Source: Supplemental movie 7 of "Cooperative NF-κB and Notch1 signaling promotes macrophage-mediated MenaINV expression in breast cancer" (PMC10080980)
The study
The authors ask how contact with macrophages changes gene expression in breast cancer cells, and test what the NF-κB and Notch1 signalling pathways do in this. In culture they film tumour cells given TNFα (an NF-κB activator), Jagged1 (a Notch1 ligand), both, or a control.

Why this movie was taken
It is the Jagged1-only condition in 6DT1 mouse breast cancer cells, serum-starved overnight. The cells stably express GFP-p65 (green), p65 being an NF-κB transcription factor; the reporter is described as cytosolic when the pathway is inactive and nuclear when it is active. Live epifluorescence, 40× objective, 37 °C, single green channel, one panel cropped around a representative cell, with parts of neighbours. One image was taken before treatment (time 0), imaging was briefly paused to add Jagged1 (80 µM, printed as "80 μm"), then continued for 4 h, about one image every 2.5 min; 91 frames. No clock or scale bar is visible in the first and last frames.

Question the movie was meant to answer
Does the distribution of GFP-p65 between cytoplasm and nucleus change over 4 h with Jagged1 alone, and if so, when and how much?

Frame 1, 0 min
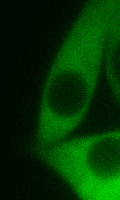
These 6DT1 breast cancer cells carry p65, the transcription-activating subunit of NF-κB, fused to GFP. In resting cells generally, IκB proteins bind p65 dimers, mask their nuclear import signal and, with IκBα's export signal, keep them mostly cytoplasmic. TNFα activates the IKK kinase, IκB is degraded, and p65 enters the nucleus within tens of minutes, often leaving again as newly made IκBα retrieves it. Jagged1 acts elsewhere: it binds Notch1, whose intracellular domain is cut free and moves to the nucleus. Crosstalk between Notch and NF-κB is reported in other cells, so the test is whether Jagged1 alone can release p65.

Before Jagged1 is added, the pathway looks inactive. In the elongated central cell, GFP-p65 fills the cytoplasm on both sides of a round, dark nucleus, and the neighbour touching its lower end excludes the reporter from its nucleus too. That neighbour is brighter overall, probably because it is thicker or expresses more reporter, so the nucleus-to-cytoplasm contrast within each cell is the useful measure. The faint nuclear signal may be a little p65 shuttling through, but in epifluorescence it could equally be light from cytoplasm above and below. Serum starvation has probably helped keep this baseline low.

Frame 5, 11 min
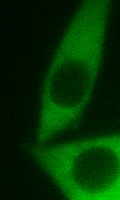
GFP-p65 stays locked in the cytoplasm through the first minutes of Jagged1. Both nuclei remain sharply dark against their surroundings, with no progressive filling, so IκB is presumably still holding most p65 outside. It is too early to settle the question: even TNFα usually needs 10 to 30 minutes for strong nuclear entry, and any indirect route through Notch cleavage and new transcription would be slower.

What does change is cell shape and position. The neighbour beside the central cell's upper part has withdrawn from view by 5 min, the central cell has narrowed, and a gap has widened between its lower end and the cell below, though their tips still lie close. The lower cell's nucleus has shifted leftward relative to the central one, so this is real movement and not just a stage shift. Ordinary motility of these cells probably explains it, with possible disturbance from adding medium; without a control, it cannot be credited to Jagged1.

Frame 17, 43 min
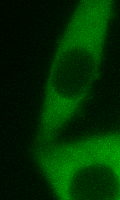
GFP-p65 is still held in the cytoplasm about 40 minutes into Jagged1, past the time when TNFα typically drives its strong nuclear entry. Both nuclei stay dark throughout the interval, with no passing pulse of nuclear signal, so Jagged1 has not triggered a fast, TNFα-like release from IκB in these two cells. A slower route, through Notch-driven transcription or secreted factors, remains possible. The central nucleus has a slightly softer outline now, but its interior has not filled, so changing cell thickness or focus is the likelier cause.

The cells keep remodelling. The two nuclei move apart: the central one gradually up its cell, the lower one away from the edge facing its neighbour, mostly by about 30 minutes. That edge hardly moves, so cytoplasm widens behind it, which indicates nuclear repositioning inside the cell, probably by actomyosin or microtubule forces. Small protrusions come and go along the central cell's margins, consistent with ordinary motility.

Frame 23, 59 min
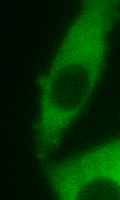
GFP-p65 remains cytoplasmic at about an hour of Jagged1, with no sign of a slower entry beginning. Both nuclei keep clear contrast with their cytoplasm throughout, so IκB retention is presumably intact. The cytoplasm brightens a little in both cells, most clearly beside the lower nucleus, but the nuclei do not fill. Cells thickening as they change shape would explain this better than pathway activation.

The lower cell's facing edge now retreats together with its nucleus, keeping a similar depth of cytoplasm between them, so the cell seems to be moving or retracting as a unit. The gap opens, and the central cell's tip thins to a faint strand near its neighbour, probably a weakening contact or a trailing tether. Short-lived protrusions appear along the central cell's flanks and tip, suggesting active cortical actin. Its nucleus reverses its earlier drift, but both nuclei shift the same way by similar amounts, so some field drift may contribute.

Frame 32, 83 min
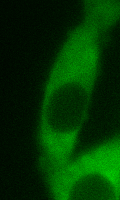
GFP-p65 remains cytoplasmic past 80 minutes of Jagged1, and both nuclei stay darker than their surrounding cytoplasm throughout. The lower nucleus looks less dark than the central one, but its whole cell is brighter, so out-of-focus cytoplasmic light is a likelier cause than p65 entry. A delayed response through Notch-driven transcription has still not appeared.

Motility now brings the cells back together. The lower cell retreats slightly until about 69 minutes, when the central cell's tip also pulls back. Both then advance: the central cell's nucleus and surrounding cytoplasm shift toward the neighbour while the neighbour's edge and nucleus return. These opposing movements rule out field drift as the main cause. By 80 to 83 minutes a broad end meets or overlaps the neighbour, so the earlier thinning strand did not lead to lasting separation. Small protrusions beside the central nucleus come and go, then the flank smooths, suggesting local actin-driven ruffling or blebbing.

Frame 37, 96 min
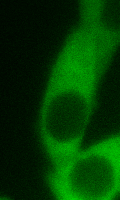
GFP-p65 is still retained in the cytoplasm after about an hour and a half of Jagged1. The lower nucleus, now almost wholly in view, is clearly darker than the cytoplasm ringing it, and the central nucleus shows no filling, with a signal still only about 0.3 of its cytoplasm, so neither cell shows a delayed release of p65.

The lower cell's nucleus also repositions. It travels steadily toward the contact, much farther than the cell's facing edge, so the cytoplasm between them shrinks to a narrow rim. This reverses its earlier move away from that edge and again points to transport inside the cell, probably by actomyosin or microtubule motors. The central nucleus shifts more modestly toward it, and the contact persists, though overlap and adhesion cannot be told apart here.

At the other end, a dimmer third cell moves in against the central cell's upper flank. Ragged protrusions at 85 to 88 minutes give way to a smoother-edged sheet by 93 to 96 minutes, and from about 91 minutes a dark region with a defined edge comes into view behind it. That region is brighter than empty background but much dimmer than the sheet, so it is most likely this cell's own p65-excluding nucleus, and the sheet its advancing front.

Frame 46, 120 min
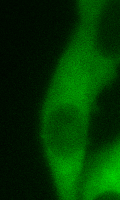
The central nucleus begins to lose its exclusion of p65, close to two hours into Jagged1. Its signal creeps up from about 0.3 of the cytoplasm at 96 min to nearly 0.4 at 112 min, then climbs faster to about half by 117 min, rising further by 120 min. The nuclear signal itself rises by well over half, while the cytoplasm changes little. In the same frames the adjoining upper cell's nucleus stays equally dark, so a change of focus across the field is unlikely. A small, partial p65 entry fits best. The filling is slightly stronger on the side facing the neighbour and the outline softens, so cytoplasm over or under a tilting nucleus could still contribute, and the nucleus remains dimmer than its cytoplasm. The visible rim of the lower neighbour's nucleus remains dark.

That nucleus reverses again, moving away from the contact quickly until about 107 min and then more slowly, while much of the cell's facing edge holds position, so cytoplasm widens behind it. A cleft opens between the cells, revealing the central cell's tapered tail running alongside the neighbour. This clean parting favours overlap or weak adhesion over a firm junction. The upper cell meanwhile advances along the central cell's flank, its nucleus following behind the sheet, which puts out ragged protrusions at about 115 min.

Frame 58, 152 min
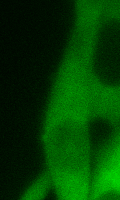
Part of the p65 pool now appears to be inside the central nucleus, although the cytoplasm still holds more. Nuclear signal climbs to about 0.8 of the cytoplasm by 136 to 141 min, then eases to about three quarters by 149 to 152 min, so entry has reached a partial plateau. The nuclear signal itself rises by about a third from 120 min while the upper cytoplasm dims only slightly. The adjoining upper cell's nucleus stays sharply dark throughout, which argues against a general focus change. Local thickening over the nucleus could add to the gain, but partial release of p65, with import and export nearly balanced, is the better reading. The visible part of the lower neighbour's nucleus stays dark to about 149 min, with at most a slight lightening at 152 min.

The cells crowd together. The central nucleus moves toward the lower neighbour and the tail below it broadens. The upper cell's sheet and dark nucleus advance along the central cell's flank, mostly after 136 min, narrowing the cleft. On the opposite side, a process appears from 136 min and reaches the central cell by 147 min, meeting or overlapping it, probably by actin-driven extension.

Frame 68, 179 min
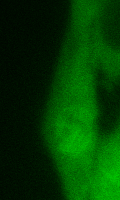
P65 now moves into the nuclei of two cells together, nearly three hours into Jagged1. In the central cell, nuclear signal is still about 0.8 of the cytoplasm at 160 min, draws level at about 165 to 168 min, and outshines it from 171 min, reaching about 1.3 times by 176 min, with small dim patches that could be nucleoli. The nuclear signal rises by half in about 16 minutes while the cytoplasm dims slightly, which fits relocation better than new reporter. The brightening is strongest toward the tail side and the nucleus shifts back up its cell as the margins blur, so local thickness may shape the pattern.

The lower neighbour's nucleus begins filling too. Its visible edge, still about half as bright as its cytoplasm at 152 to 155 min, lightens steadily and nearly merges with it by 179 min, while that cytoplasm stays nearly constant until it dims slightly at the end. Only an edge is in view, so the degree is uncertain, but the timing follows the central cell closely.

The adjoining upper cell shows no such change: its oval, cytoplasm-ringed nucleus stays dark as it travels, so the response is not shared by every cell. That cell advances slightly until about 165 min, then withdraws quickly, opening a wedge beside the central cell. The process on the opposite side thins by 165 to 171 min and is gone by 173 min, so these contacts were transient.

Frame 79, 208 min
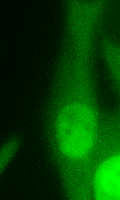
GFP-p65 is now accumulating in two nuclei, so NF-κB has switched on in these cells about three hours into Jagged1. The central nucleus stands out with a sharp edge by 189 min and keeps gaining through 208 min, from about 1.3 to 1.7 times its cytoplasm, which dims a little. That opposite change indicates relocation, presumably after IκB loss, and not simply more reporter. The persistence and crisp oval outline make my thickness and defocus explanations unlikely; the dim internal patches are probably nucleoli.

The lower neighbour completes its switch in view. Its nuclear edge matches the cytoplasm at about 181 to 184 min, shows as a brighter dome at 187 min, and grows far brighter by 195 min as more of the nucleus enters view. Its inversion comes about 15 minutes after the central cell's, and two near-synchronous cells suggest a shared cue.

The adjoining upper cell draws back further and its nucleus stays dark, so a cue reaching all three has either missed it or been too weak there. The delay fits an indirect route, such as Notch-driven transcription or secreted cytokines, but imaging stress or starvation could contribute, and this movie has no control. A new process arrives from the opposite side by 203 to 208 min.

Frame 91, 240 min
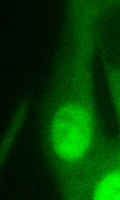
NF-κB stays on to the end of the 4 h in two cells, and p65 is still building up in the central nucleus. That nucleus brightens gradually from 208 min, levelling by about 235 to 240 min, and goes from about 1.7 to 2.2 times its cytoplasm, which dims somewhat, so import still outpaces export for most of this interval. The lower neighbour's nucleus also stays far brighter than its cytoplasm as it moves away from the central one, though part of its signal is saturated, so further gain there cannot be judged. Neither cell shows p65 leaving. Newly made IκBα often retrieves p65 after a TNFα pulse, so an ongoing stimulus, perhaps a secreted cytokine or Notch-driven product, may be keeping IκB low; the movie may also simply end too soon.

The adjoining upper cell never responds. More of its nucleus is in view again by 224 to 240 min and it is as dark as two hours earlier, well below its cytoplasm, though it sits beside a strongly responding cell in the same Jagged1 medium. A cue acting equally on every cell therefore does not explain the result by itself; cells probably differ in Notch1, reporter or cytokine sensitivity.

Without a control, Jagged1 cannot be named as the cause. The opposite-side process retracts until about 219 min, then re-extends as a thinner strand without reaching the central cell, consistent with continuing motility.

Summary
In resting cells, IκB holds p65, an NF-κB subunit, mostly in the cytoplasm; when IκB is degraded, p65 enters the nucleus and drives transcription. Jagged1 instead activates Notch1, so any effect on p65 would need crosstalk or an indirect route. Here GFP-p65 is excluded from the central and lower nuclei before treatment and stays so past 96 min, with the central nucleus at about 0.3 of its cytoplasm. From about 112 min the central nucleus fills partway, reaching about 0.8 of its cytoplasm at 136 to 141 min and holding near three quarters to about 155 min. A second, faster rise carries it past its cytoplasm at about 168 min, to 1.7 times at 208 min and 2.2 times at 240 min, while the cytoplasm dims. The lower neighbour's nucleus starts filling at about 152 to 157 min, draws level at about 181 to 184 min and is strongly positive by 189 min. An adjoining third cell keeps p65 out of its nucleus to the end. Meanwhile the cells keep moving, making and losing contacts and repositioning their nuclei.

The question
Yes, the distribution changes, but late and in two of three cells. In the central cell p65 is clearly cytoplasmic to about 107 min, partly nuclear from about 120 to 160 min, and mainly nuclear from about 171 min to the end. Its nucleus-to-cytoplasm ratio rises about ninefold, from roughly 0.25 to 2.2. These are estimates, since epifluorescence adds out-of-focus light and the early partial phase may include a thickness effect, though the third cell's unchanged dark nucleus argues against a general focus shift. The lower neighbour ends the same way, but its signal is partly saturated and its nucleus only partly in view. The movie cannot show that Jagged1 is the cause, because it has no control within it. In the paper's separate control film, one 6DT1 cell drifts only from about 0.35 to 0.5 and never inverts, which makes starvation and imaging alone less likely, but it is a single cell.

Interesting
First, two touching cells respond within about 15 minutes of each other after a long delay, while the upper cell, in the same medium and at times against the central cell, still excludes p65 at 240 min. In the paper's Jagged1 film of MDA-MB-231 cells, likewise, one of two touching cells fills its nucleus only in about the last 25 minutes and the other does not. A patchy secreted or contact cue, or differences in Notch1 level, could explain this; with so few cells I have low confidence. Sparse cultures, medium transfer, and TNFα or IL-1 blockade, alongside Notch-inhibited cells and Notch1 staining of the same cells, would test it.

Second, p65 shows no exit for over an hour after it becomes mainly nuclear. In the paper's TNFα film, one 6DT1 cell fills to just under its cytoplasmic level at roughly half an hour and empties by about two hours. Under Jagged1, IκBα feedback may be weak or outpaced by continuing stimulation. The persistence is clear, the mechanism a guess. Longer imaging with an IκBα reporter, and washing out Jagged1, would help.

Third, the lower nucleus travels back and forth before p65 enters, at times while the cell edge holds still. Motor or actomyosin forces probably move it. I am fairly confident of the movement within the cell, not of its cause. Labelled nuclei and microtubules with dynein or myosin inhibitors would separate these, and show whether movement relates to p65 entry.

